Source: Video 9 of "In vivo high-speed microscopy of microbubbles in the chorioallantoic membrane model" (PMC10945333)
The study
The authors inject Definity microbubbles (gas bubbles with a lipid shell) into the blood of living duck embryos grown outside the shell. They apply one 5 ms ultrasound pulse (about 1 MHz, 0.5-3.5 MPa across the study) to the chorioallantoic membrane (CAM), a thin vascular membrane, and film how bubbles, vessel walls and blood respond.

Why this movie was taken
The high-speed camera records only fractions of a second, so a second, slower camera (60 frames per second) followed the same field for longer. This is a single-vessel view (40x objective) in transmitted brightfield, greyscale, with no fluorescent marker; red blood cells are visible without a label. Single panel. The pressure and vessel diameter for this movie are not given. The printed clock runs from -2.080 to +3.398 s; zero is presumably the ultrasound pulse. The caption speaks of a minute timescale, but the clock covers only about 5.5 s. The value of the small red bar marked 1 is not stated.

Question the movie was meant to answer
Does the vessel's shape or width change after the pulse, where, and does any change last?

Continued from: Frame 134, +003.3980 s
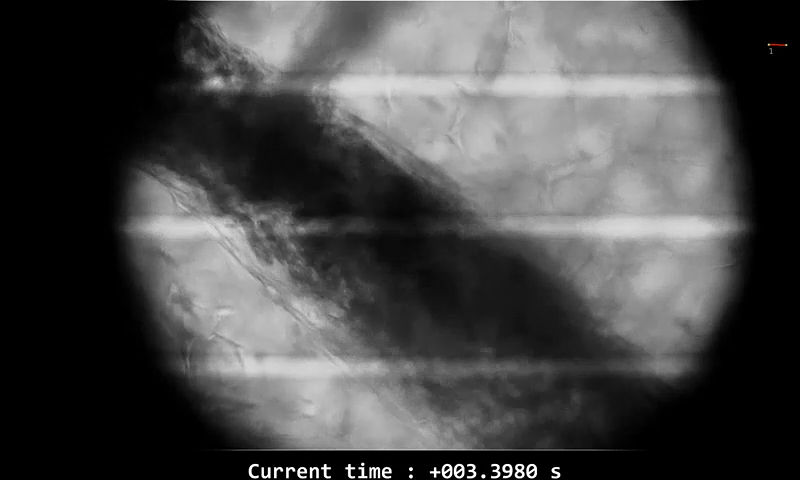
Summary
In this vessel of the embryo's respiratory membrane, the heart drives nucleated red cells, whose haemoglobin darkens the lumen, while an elastic wall holds it open. From -2.080 to about -0.100 s the wall stays quiet and blood runs downslope past the junction, by nearly half the blood column's width every 33 ms. The side vessel drains into it, so this is probably a venule with a tributary. At -0.067 s the tissue lurches. By -0.001 s the column past the junction is darker and a quarter to two fifths broader. The change precedes clock zero, so the ultrasound link is probable but depends on a clock offset.

Two lasting changes follow. Flow in the main vessel reverses: from +0.032 s near-wall cells travel upslope, at first at about a seventh of the earlier speed, then about a third, until the end. The vessel also keeps widening for about 2.6 s and then holds. The first jump is too fast for muscle and was probably passive; the slow phase could be wall creep, lost tone or raised pressure. I identified no microbubbles and saw no red cells spreading outside.

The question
Yes: the vessel widens past the junction and the change lasts. Blood-column width is steady before the pulse, roughly half again as large at +1.187 s, about 40-90% larger at +1.880 s, and 1.6-2 times the baseline from +2.573 s, with little further change by +3.398 s. Almost all of this is outward movement of the upper-side boundary; the lower wall fibres nearly keep their line. No recoil or constriction appears. The authors' caption likewise calls it sustained vasodilation at the site of microbubble activity.

Membrane close to the moving wall is displaced outward by about a third of the original column width, while membrane farther away moves much less, so shared drift does not explain the widening. Focus also changes, so true diameter is less certain than its direction. Brightness changes in a strip past the junction are lighting steps and say nothing about blood. Permanence, and cause without a no-bubble control, remain open.

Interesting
The widening has two stages, a jump within 66 ms and a creep over seconds. In soft hydrogels a single bubble pushed by ultrasound indents the wall only transiently, by micrometres (PMC7605868), so the later stage probably needs something that outlives a 5 ms pulse. Confidence in the two stages is high, in their cause low. Repeating the pulse with muscle relaxed in advance, or with pressure measured in the vessel, would separate lost tone from distension.

The main stream reverses while the side vessel still appears to drain toward the junction. An obstruction, a leak or rerouting outside the field could reverse the pressure difference. The reversal is near certain, its origin unknown. A wider view with flow mapped in neighbouring vessels before and after the pulse would locate it.

The deformation is one-sided. The branch or matrix may anchor one wall more than the other, or a bubble may have acted locally. A pale gap inside the lower fibres at -0.001 s later received loosely packed cells, so it may be lumen. Depth imaging with labelled endothelium and a plasma tracer would test both and reveal leakage.

